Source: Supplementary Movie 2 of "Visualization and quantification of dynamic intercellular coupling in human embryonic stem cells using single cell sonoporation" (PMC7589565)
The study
The authors culture human embryonic stem cells (line H9) as adherent colonies on Geltrex-coated glass-bottom dishes. They attach RGD-coated microbubbles to the surface of some cells and apply one short ultrasound pulse, a method (sonoporation) meant to open a brief pore in the membrane of cells carrying a bubble. They use it to study gap-junction communication between cells.

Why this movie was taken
It is the colony-scale version of the dye experiment, with microbubbles on multiple cells in one field (linked to Figure 3). Propidium iodide (PI, 668 Da, 100 µM) is in the medium; it does not cross intact membranes and fluoresces once bound to nucleic acids, most strongly in nuclei. One grey-scale panel of PI fluorescence, 20× objective, 125 frames, 512 × 512 pixels; bubbles are not labelled. The paper says dead cells are PI-bright before ultrasound, unrelated to sonoporation. The pulse is described as about 8 µs, 0.4 MPa. No clock or scale bar is visible in the frames supplied; frame interval and the frame of the pulse are not stated.

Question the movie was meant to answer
Does PI signal change in the colony around the ultrasound pulse, and if so in which cells, when, and with what pattern over time?

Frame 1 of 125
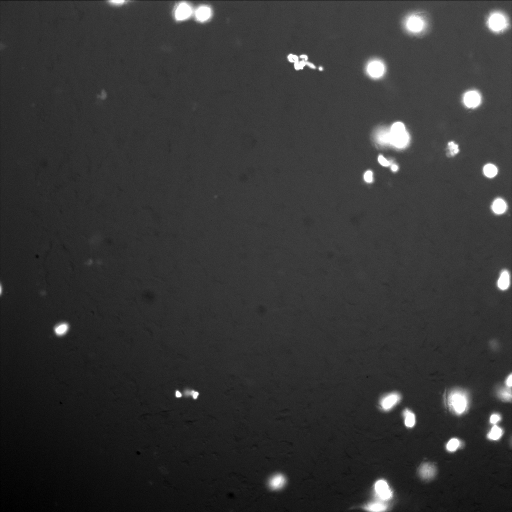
Human embryonic stem cells grow as tight, epithelium-like sheets, joined by E-cadherin adhesions and by connexin channels that, in other work, pass ions and molecules up to roughly 1 kDa. Each cell's plasma membrane excludes the cationic dye PI, so a healthy colony is almost invisible here even though dye bathes it. RGD tethers the microbubbles to integrins on some cells. When ultrasound drives a bubble to oscillate or collapse, it should tear a small pore beneath it, letting PI diffuse in and bind RNA and DNA until the membrane reseals. PI therefore reports which cells are breached and how much dye enters; at 668 Da it might also cross gap junctions, though nucleic-acid binding would hold much of it back.

At this point the membranes across the centre of the field appear intact: that broad area shows only diffuse background, presumably free dye and out-of-focus light, with no nuclei standing out. The cells already saturated with PI, mostly toward one flank, have lost membrane integrity and are probably dead. Several are compact and rounded, and some signal is broken into bead-like clusters, suggesting fragmented apoptotic nuclei. The blurred ones probably lie above the focal plane, as detached cells do. Nothing yet indicates sonoporation, so this serves as the baseline.

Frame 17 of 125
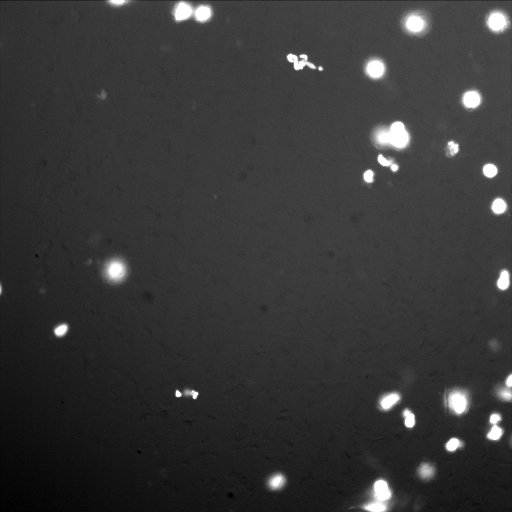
Most of the colony's membranes still exclude PI, and the one conspicuous newcomer is not a freshly porated cell. A cell already full of PI enters from the flank with few dead cells and glides steadily inward, passing the attached PI-bright cell there without disturbing it. An adherent cell opened by a bubble would brighten in place, whereas this one arrives bright and travels, so it is most likely a dead, detached cell carried by flow in the medium. Its broad, soft halo fits a cell floating above the colony. The cells it passes over stay dark, so it leaves no lasting PI signal in them.

On the opposite flank a few attached cells are slowly admitting PI. Beside a very bright dead cell, a streak and two faint ovals brighten in place from the first few frames, and by about frame 15 a soft haze appears next to another dead cell in the same cluster. They gain signal steadily while the background hardly changes, which favours dye crossing weakened membranes over drifting out-of-focus material. Their staggered starts, next to dead cells, suggest local membrane failure, perhaps early death, more than a single pulse. The other dead cells mostly hold position and brightness, including the blurred ones, so those are probably still loosely stuck to the colony rather than floating free, as I had implied.

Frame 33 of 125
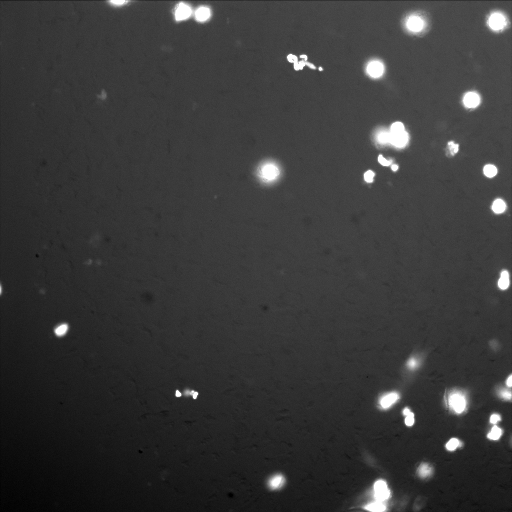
An attached cell beside the dead-cell cluster is now clearly taking up PI: the soft haze of the last note has become strong uptake in place. It brightens first as a diffuse patch, then from about frame 24 gains a compact, brighter core inside a dimmer, elongated halo that reaches back toward the neighbouring dead cell. Its membrane has probably been breached, with dye spreading through the cytoplasm, binding RNA and building up where nucleic acid is densest, probably the nucleus. The core could instead mark the entry site. The halo may be the cell's own body or dye in a neighbour, which this view cannot separate.

The streak and the faint ovals nearby also keep brightening, more slowly, so their uptake continues. These cells started at different times and all fill gradually, which a single short pulse should not produce. Spontaneous membrane failure near dying cells is therefore the likelier cause, though nothing here shows what opened them. Most of the colony still excludes PI, and the drifting dead cell crosses it without leaving a stained trail.

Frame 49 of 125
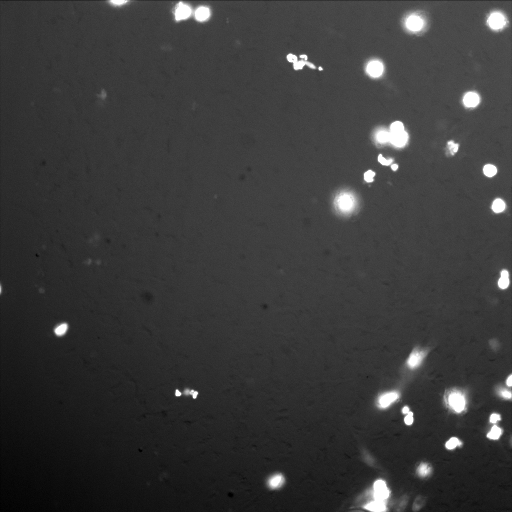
The breached cell is still accumulating PI, so its membrane has probably not fully resealed, although dye already inside could also brighten by binding more nucleic acid. Its signal strengthens steadily rather than in a jump, and the bright zone grows from the compact core into an elongated oval pointing away from the neighbouring dead cell. Dye probably entered on one side and is filling the nucleus as binding slows its diffusion. This makes the entry-site reading of the core more plausible than my last note allowed.

Toward the edge of the dead-cell cluster, the streak and two oval patches also brighten slightly in place, one oval now looking nucleus-like. These cells could have smaller pores of their own or receive a little dye from neighbours; nothing here shows transfer between cells. The faint patches on the opposite flank do not brighten, which argues against active uptake there. Most of the colony still excludes PI, and the dead cell keeps drifting across it.

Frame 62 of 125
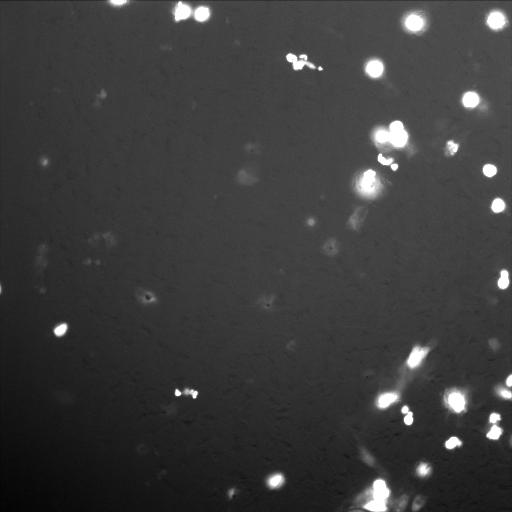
The colony has just been porated: between frames 61 and 62, about twenty scattered sites in cells that had excluded PI begin taking it up together, while frame 61 still looks like the frames before it. Such synchrony across separate cells points to the ultrasound pulse rather than spontaneous death. Nearly all of the darkest spots in the bright-dye background of the central colony become PI sites, so those spots were probably attached microbubbles; many fade or vanish as PI appears, and several patches still surround a dark point. Each bubble probably opened a pore in the cell beneath it.

The uptake is mostly faint, up to cell-sized and sometimes irregular in outline, as expected if dye is entering the cytoplasm and binding RNA before it loads the nucleus; a few sites are compact bright spots or rings close around the dark point. Strength varies, suggesting pores of different sizes. Most cells between these sites stay dark, with no clear transfer to neighbours yet, and the dead cells are largely unchanged.

The cells filling slowly beside the dead-cell cluster began more than 45 frames before this event and show no jump at it, so they more likely failed spontaneously than by sonoporation.

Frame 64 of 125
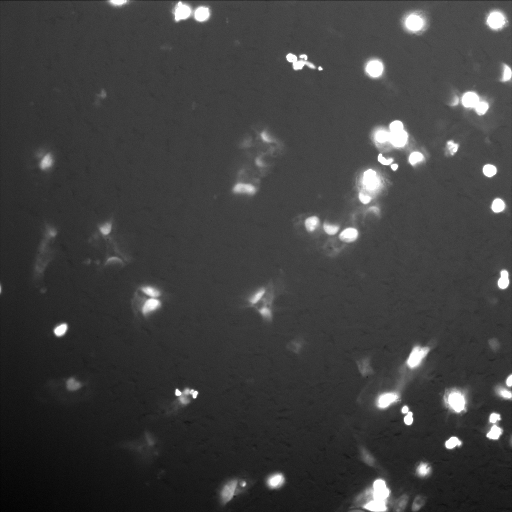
PI is now flooding from the entry sites into nuclei, where abundant DNA holds it. The faint patches of frame 62 give rise to sharply outlined nuclei that outshine the surrounding cytoplasm. Several nuclei first light as a crescent or band on the side facing an entry patch, and some then fill across. This points to PI binding the nearest chromatin first, so the staining advances as a front away from the pore. Total signal keeps rising, so dye is probably still entering, though binding of dye already inside also contributes.

Nuclei often light in pairs or small groups around one site, some on opposite sides with their facing edges brightest. My earlier picture of one pore in the single cell beneath each bubble therefore looks too simple. A bubble over a cell border could breach two cells, or PI could pass through gap junctions; nothing here separates these. Cells farther away stay dark, and the dead cells stay largely unchanged.

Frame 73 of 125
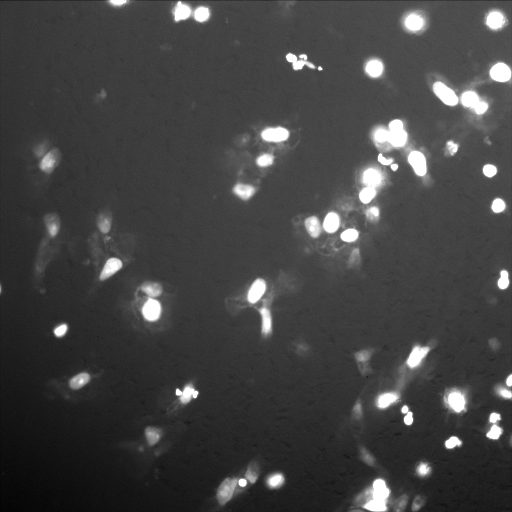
The porated cells are now sorting into two groups, probably by how long their pores stay open. Many nuclei that were crescents fill from the entry side across to complete ovals by about frame 69, while others, including an elongated one and a triangular one, are still filling at frame 73. Several reach the camera's limit, as the dead cells do. They cannot be ranked against the dead cells, but they hold much more PI than the grey nuclei, probably through larger or slower-sealing pores.

Others fill evenly but stay grey, and a few lose their bright leading band as the far side brightens. In these cells a limited amount of dye is probably spreading through the chromatin after entry has nearly stopped, as resealing would predict. Brighter spots inside several dim nuclei are probably RNA-rich nucleoli.

Cytoplasmic patches beside some filled nuclei fade, consistent with DNA drawing dye inward, though dye leaking back out would do the same. Beside some sites, including the central group, faint nucleus-like shapes appear late, from about frame 67 onward. Their delay and weakness favour dye passing from neighbours, possibly through gap junctions, but small direct pores would look similar. Distant cells remain dark.

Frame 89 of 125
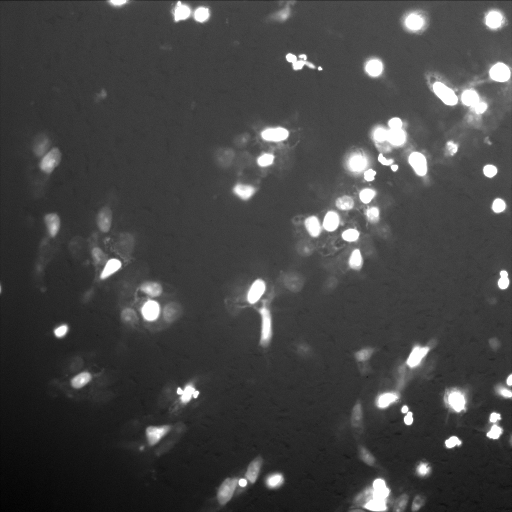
PI is now reaching a second tier of cells: faint, evenly stained nuclei emerge gradually beside the brightly loaded ones. Two flank the brightest cell of one group, and others surround the central sites, several with nucleolus-like spots. Most begin to rise several frames after the pulse and then climb steadily rather than jumping. Their delay, weakness and closeness to heavily loaded cells strengthen the case for gap-junction transfer, which human embryonic stem cells are known to support for small dyes (PMC3699729), with each nucleus holding whatever dye arrives. Small direct pores at the rim of each bubble's damage would still look similar, and no junction blocker is tested here. Cells farther away remain dark, so any spread reaches roughly one neighbour deep.

Uptake in the first tier has not finished either. One central nucleus I would have counted as limited brightens until its nucleoli are masked, the elongated one keeps filling away from its entry site, and a nearby wedge-shaped nucleus, which first appeared only after the pulse sites had lit, goes from grey to bright. These cells probably still leak or are still being supplied by a neighbour, though slow dye redistribution contributes. Several grey nuclei barely change, as resealing predicts. A cell at the colony's edge, away from the main groups, also starts to fill from one side. A floating dead cell drifts off, uncovering a lobed, PI-bright cell rather than a new uptake event.

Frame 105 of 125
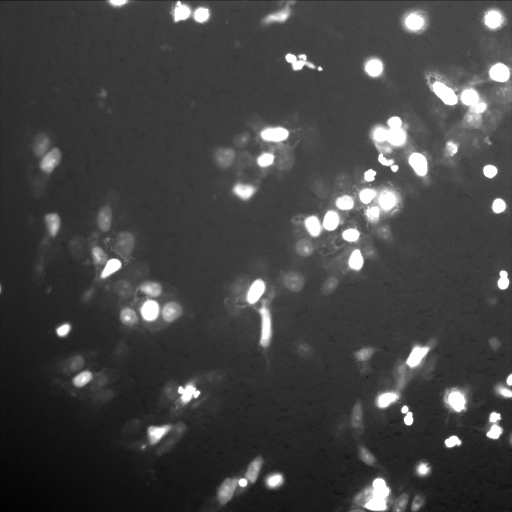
PI keeps accumulating in the second tier of cells, which are still gaining dye long after the pulse. The two nuclei flanking the brightest cell of one group are now plainly outlined, with nucleolus-like spots, and neighbours of the central sites brighten steadily in place. Fainter nuclei also emerge around several groups, some apparently a second cell away, so my "one neighbour deep" limit now looks too tight.

The gain is greatest around heavily loaded cells. Several grey pairs, probably resealed, barely change and recruit few neighbours. This is what gap-junction transfer from persistently leaky cells would produce, each recipient's DNA and RNA trapping dye and slowing its onward spread. Slow leakage through small direct pores could give the same gradient.

The two tiers are not cleanly separate in brightness. A central nucleus that emerged late and faint, after its neighbours had lit, has brightened until its internal detail is nearly masked, so a late start need not mean little dye; that cell may have its own slow leak or strong coupling to its neighbours. An elongated cell at the colony's far edge also keeps brightening. The floating dead cell drifts across the cluster without staining it, and distant cells remain dark.

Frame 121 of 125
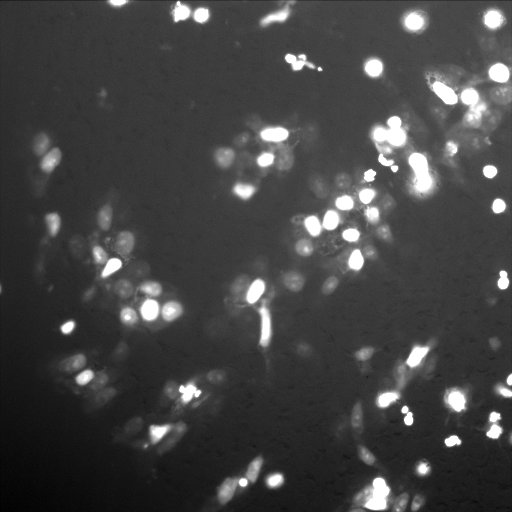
PI is still moving into the second tier of cells, at about the pace of the previous stretch and without a new burst of first-tier entry. Beside several loaded groups, recipient nuclei that were vague now have clear outlines and nucleolus-like spots, and fainter ones appear farther out. The two nuclei flanking the brightest cell of their group gain more slowly as they near its displayed brightness, while the previously quiet grey pairs still barely change, as resealed cells should.

Isolated PI-bright dead cells have no comparable ring of stained neighbours, so glare or mere closeness to a bright cell cannot explain the pattern. Coupling to leaky live cells remains my favoured source. However, raised calcium closes connexin channels in other systems (PMC7014422), so if calcium enters through open pores, transfer should weaken; small slow leaks in the recipients remain possible.

The floating dead cell drifts on and nearly stops against another PI-bright cell, perhaps sticking to it. It uncovers one faint cell that was already brightening before it was covered and is brighter now, so this is continued uptake rather than a new event. A PI-bright cell that had stayed attached on the opposite flank has also crept about half its own width, so its hold on the dish or colony is loosening.

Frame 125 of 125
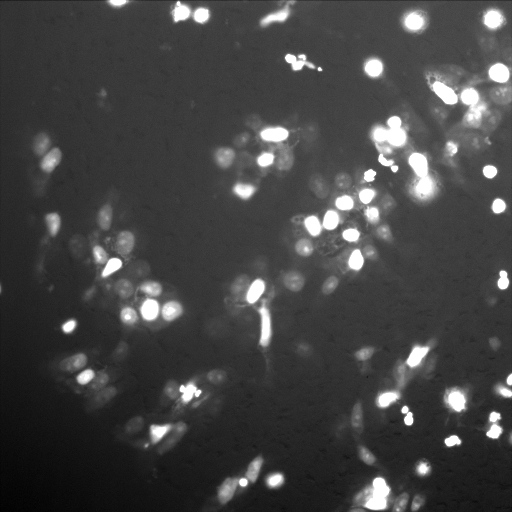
Dye delivery to the second tier has not stopped when the movie ends: over these last frames the recipient nuclei go on gaining PI at about the same rate as during the preceding stretches, while grey first-tier nuclei stay flat and the fully loaded ones are too bright for any change to show. No new cell clearly starts taking up PI. The steady climb suggests that the source, leaky neighbours or slow leaks of the recipients' own, is still open and that the recipients' nucleic acids are not yet full. Loaded nuclei stay bright because nucleic acids retain PI, so lasting signal alone does not mean an open pore; the continued rise is the better sign of entry.

The drifting dead cell has almost halted beside the PI-bright cell it met. The neck of signal joining them narrows but does not break, so whether they have stuck or merely overlap at different heights stays undecided.

By the end, the colony holds clusters of heavily loaded porated cells, dimmer ones that probably resealed, and late-stained neighbours still filling, with most distant cells still excluding PI. Gap-junction transfer fits those neighbours best, but without a blocker, small direct pores remain possible.

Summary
Intact plasma membranes keep PI out of most of the colony, so before the pulse the signal comes mainly from dead cells. A few attached cells beside dead neighbours fill slowly, some from the first frames and the clearest from about frame 15, probably by spontaneous membrane failure. Between frames 61 and 62, about twenty scattered, previously dark sites begin taking up PI together, many at spots that probably marked microbubbles. By frames 63–64, PI enters nuclei as crescents or bands facing the entry sites, as expected when chromatin traps dye nearest its source. By frame 73, porated cells diverge: some nuclei reach the camera's limit, implying large or persistent pores, while others stay grey, consistent with resealing. Mostly between frames 65 and 78, fainter nuclei begin to appear beside loaded cells, and by frame 105 some lie apparently two cells away. They brighten gradually and show nucleolus-like spots, consistent with slow dye delivery, possibly through gap junctions, and they are still gaining at an undiminished rate when the movie ends. Many cells still exclude PI. No frame interval is given, so rates in seconds are unknown.

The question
Yes. PI signal changes sharply around the presumed pulse, which is inferred from synchronous onset at frame 62 rather than marked. First, scattered cells light at entry sites (frames 62–64). Their nuclei then fill and split into bright and grey groups (frames 64–73, with some filling to about frame 90 or later). Meanwhile fainter neighbours appear and strengthen steadily (from about frame 67 to the end), mainly around heavily loaded cells, while most distant cells stay dark. Existing dead cells are largely unchanged. The movie answers which cells, in what order and with what pattern clearly, but real timing only partly. It does not establish how neighbours acquire PI: the authors describe it as gap-junction transfer, and dye coupling is known in human embryonic stem cells (PMC3699729), but small direct pores remain possible here. Bubble attachment is also inferred, and PI retention and camera saturation hide when pores close.

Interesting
First, nuclei fill as a front from the entry side (frames 63–69, longer in an elongated nucleus). Chromatin binding probably slows PI, making crescents a map of pore direction. I am fairly confident of the pattern, less of the mechanism. Imaging labelled bubbles with PI and a weakly binding dye would test it.

Second, late staining gathers around the brightest cells, while grey pairs recruit few neighbours and isolated dead cells recruit none. The recipients climb almost linearly to the last frame, and a few late starters become as bright as the display allows. Persistently leaky cells may act as dye sources, surprising if calcium entry closes their junctions, as it does in other cells (PMC7014422). Confidence is moderate. Connexin knockout or blockers, calcium imaging, and a co-delivered dextran too large for junctions would separate transfer from direct pores.

Third, some heavily loaded cells show net-like cytoplasm by about frame 69 and foamy cytoplasm from about frame 81, the latter especially beside the elongated bright nucleus near the dead cells. This could be vacuoles or swollen organelles excluding dye, perhaps from calcium overload, or merely RNA-rich cytoplasm becoming visible. Confidence is low. Organelle markers, low-calcium medium and later viability tests would help.

